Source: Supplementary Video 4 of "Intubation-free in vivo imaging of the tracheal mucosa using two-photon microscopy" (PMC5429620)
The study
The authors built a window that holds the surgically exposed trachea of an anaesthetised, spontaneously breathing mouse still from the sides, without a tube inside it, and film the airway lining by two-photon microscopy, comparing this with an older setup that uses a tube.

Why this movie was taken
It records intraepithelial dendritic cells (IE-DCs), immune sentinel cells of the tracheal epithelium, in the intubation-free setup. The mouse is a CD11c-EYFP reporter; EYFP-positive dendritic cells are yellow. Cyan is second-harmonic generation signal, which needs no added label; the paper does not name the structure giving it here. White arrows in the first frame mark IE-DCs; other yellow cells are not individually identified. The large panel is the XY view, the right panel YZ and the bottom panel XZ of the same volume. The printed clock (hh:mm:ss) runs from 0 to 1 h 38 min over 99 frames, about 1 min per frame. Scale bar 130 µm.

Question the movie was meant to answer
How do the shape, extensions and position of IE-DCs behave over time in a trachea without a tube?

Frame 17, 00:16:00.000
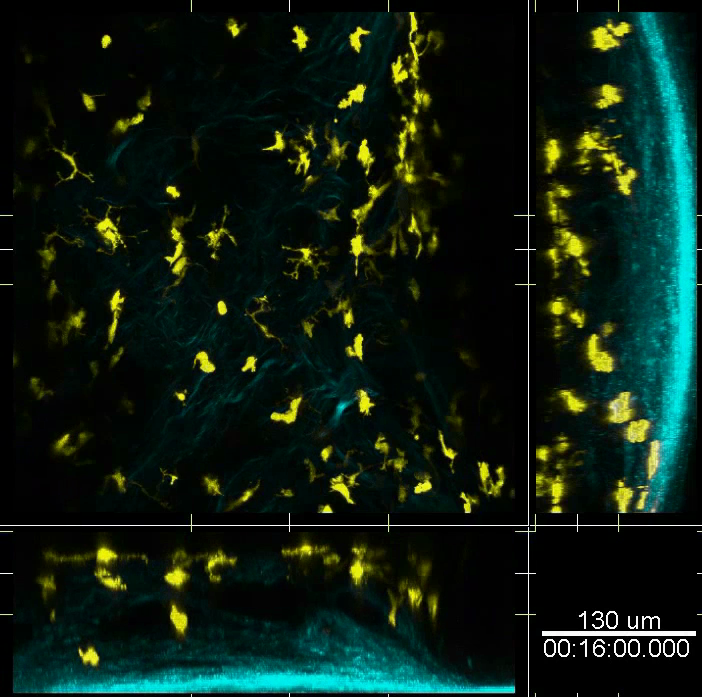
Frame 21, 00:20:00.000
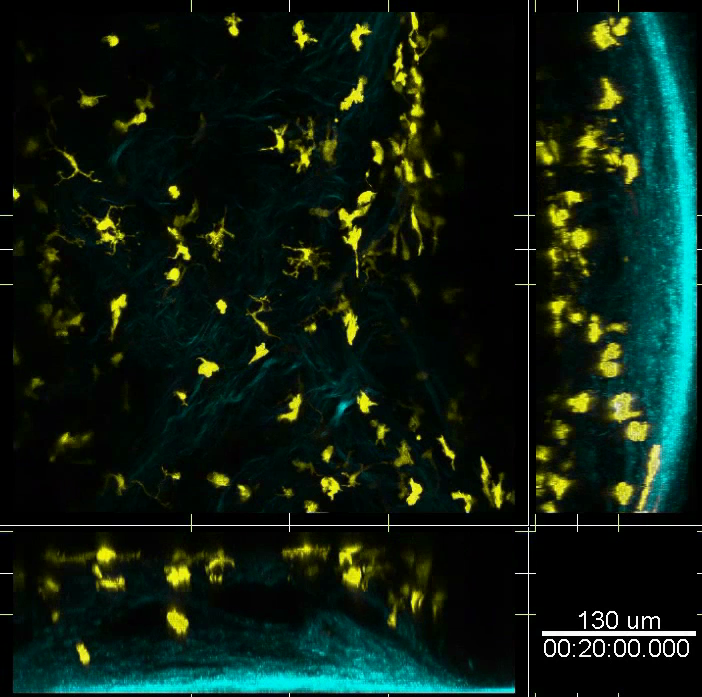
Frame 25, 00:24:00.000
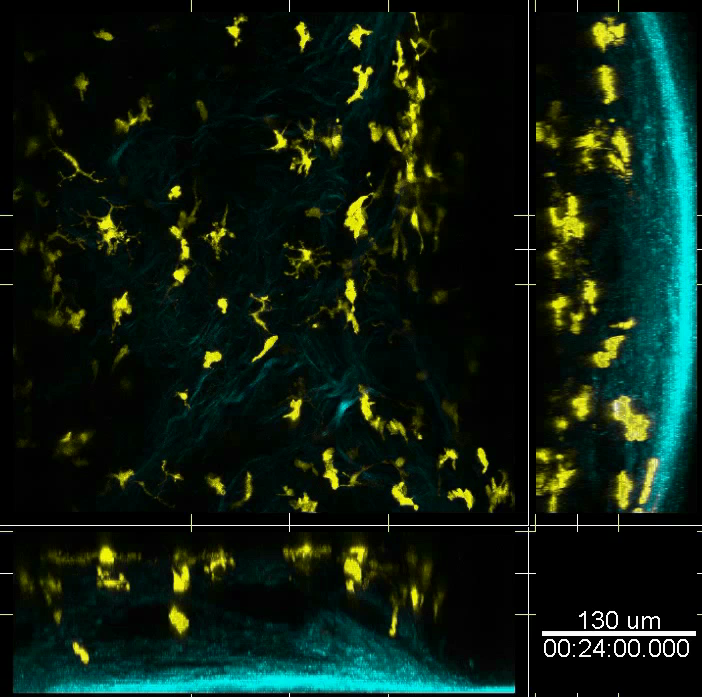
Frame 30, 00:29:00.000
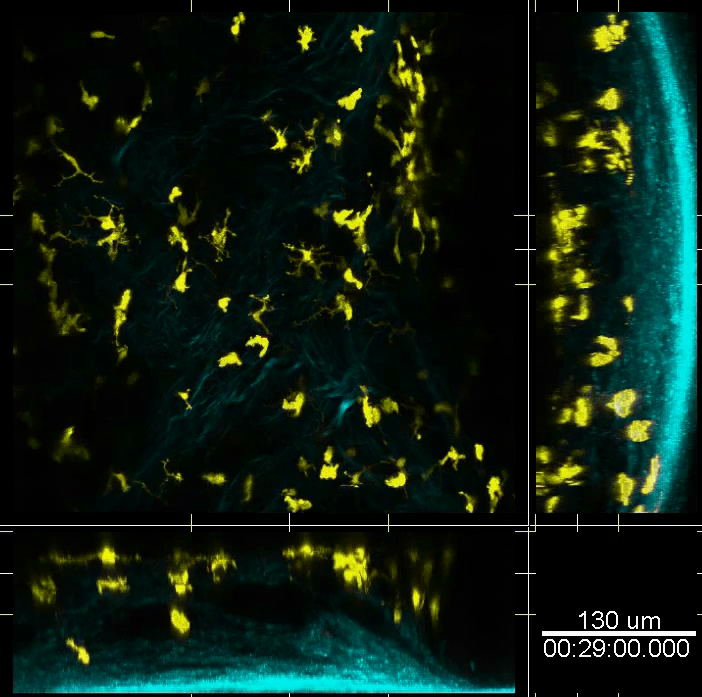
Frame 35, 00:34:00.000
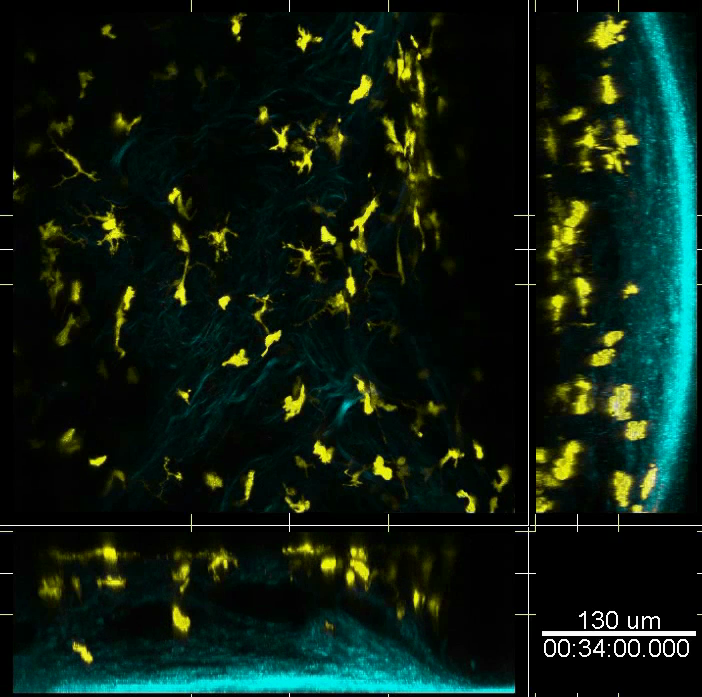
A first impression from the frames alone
Two resident IE-DCs may close the gap between them, one by sliding its body and the other by growing arms. Seen: the lowest IE-DC slides its body about 20 µm toward its upper branches by about frame 28. From about frame 53 the central IE-DC loses its even star and grows forked lower arms about 30-35 µm long. In later frames (about 76-93) its lower arms and the branched signal above the lowest IE-DC look nearly continuous. Inference: two separately noted events may be one rearrangement of the sentinel network, by mutual attraction or by filling an uncovered patch of epithelium. Overlying roaming cells make the junction ambiguous.

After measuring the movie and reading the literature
Two airway sentinel cells' arms nearly meet
In one pair of sentinel immune cells in a living mouse windpipe, the gap between their arms shrank over about 40 minutes to a few micrometres in projection, but an earlier body shift of one cell was not aimed at the other, and nothing yet separates this near-meeting from ordinary arm probing.

The decisive tests are missing: no 3D contact test, and no comparison of arm directions with chance over many pairs. What follows is one pair in one animal.

The claim was that two resident dendritic cells close the gap between them, the lower (B) by sliding its body and the central one (A) by growing arms, as one rearrangement.

Both events are there. After removing stage drift, B's body moves 21 um between about frames 14 and 30. A's lower-left arm lengthens from about frame 50. Supplementary Video 6, a close-up of A with far less overlay, shows that the branch belongs to A and not to a roaming cell. There the projected gap falls from a median 22 um (frames 35-49) to 5 um (81-89) at the lowest threshold, but only to 15 or 25 um at stricter ones. It never visibly closes, and late on A's tip lies roughly parallel to B's arm.

Against one joint event: B's slide points 62 degrees away from A, though it brings the bodies 7 um closer, and it leaves the gap between branches at about 23 um until frame 45. A already had an arm near B's direction at the start, also raised upward arms, and did not increase its total arm length.

For a joint event, and against my reading: A's lower-left sector becomes its farthest-reaching in frames 51-65 and 73-80; the mean arm direction swings to B's side after frame 65 and strengthens, partly while roaming cells hide A's right side; and the first drop in the gap, near frame 47, coincides with B's own branch lengthening or brightening, so the approach came from both sides.

By eye, neither Video 5 (one intubated pair) nor Video 8 shows a pair closing: 0 of 2, unmeasured.

The paper describes extensions "in all directions" and shows first and last views of what looks like this cell. Extension and retraction over minutes is known from tracheal explants. Neighbour sensing has been suggested for skin Langerhans cells. What is left as new is one described pair.

Seen: body shift, arm growth, shrinking projected gap. Untested: cause, contact, bias. I favour ordinary probing at about 70%, with attraction (12%) and coverage filling with avoidance (13%) not excluded. Interest is low because the sighting is correct but a single case cannot carry the story.

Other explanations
(a) Mutual attraction, or attraction to something between them: about 12%. For: late bias to B's side, both cells' branches advance. Against: pre-existing arm direction, growth elsewhere, tip turns aside; one pair.
(b) Filling an uncovered patch with avoidance of the neighbour: about 13%. For: arms enter an empty gap and end side by side without visible merging. Against: no coverage test, no repeat; B's slide leaves ground at its lower right.
(c) Bridging signal from a roaming cell at another depth: under 3% for the arm itself, which Video 6 shows leaving A before, during and after bulky cells pass. Roaming cells do obscure A in Video 4 frames 69-85. The depth panels cannot place both tips at one depth, so "a few micrometres" is a projected distance.
(d) Drift or display: rejected for the trend; drift was removed in Video 4 and the Video 6 gap is measured within each frame. Threshold does set the final value.
(e) A reacting to roaming cells touching it from frame ~67: about 2%; the gap started falling at about 47-55.

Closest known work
Nearest, opened in passages: PMC4366375. Mouse tracheal explants, hundreds of DCs with dendrites that extend and retract over minutes, laterally oriented as in Langerhans cells. Same probing; no neighbour-gap analysis in the passages seen. Left as new: only the description of one pair whose arms approach.
PMC5429620 (source, passages): same cells, extensions in all directions; neighbour distance not examined.
PMC4640173 (one passage): skin Langerhans cells enlarge their footprint at low density and may sense neighbours; a similar idea, but skin and genetics, not filmed arm growth.
PMC13418046 (abstract only): Langerhans cells move into skin wounds to give coverage; different tissue, injury.
PMC3458805 (keyword passages): airway DC motility under neuropeptides; nothing on neighbouring arms in what was returned.

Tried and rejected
Gap on Video 4 by connected components: falls clearly only at the lowest threshold and is mixed with roaming cells, so Video 6 was used. First Video 6 segmentation missed faint arms; redone. First B tracker followed a printed arrow before frame 17; redone with arrows masked. Depth panels: the XZ slab (y 215-284) excludes B and YZ is crowded. Not done: orientation test over many pairs, quantification of Videos 5 and 8. An earlier draft called the linking story unsupported outright; narrowed to undecided because of the late directional swing and B's own branch advance.

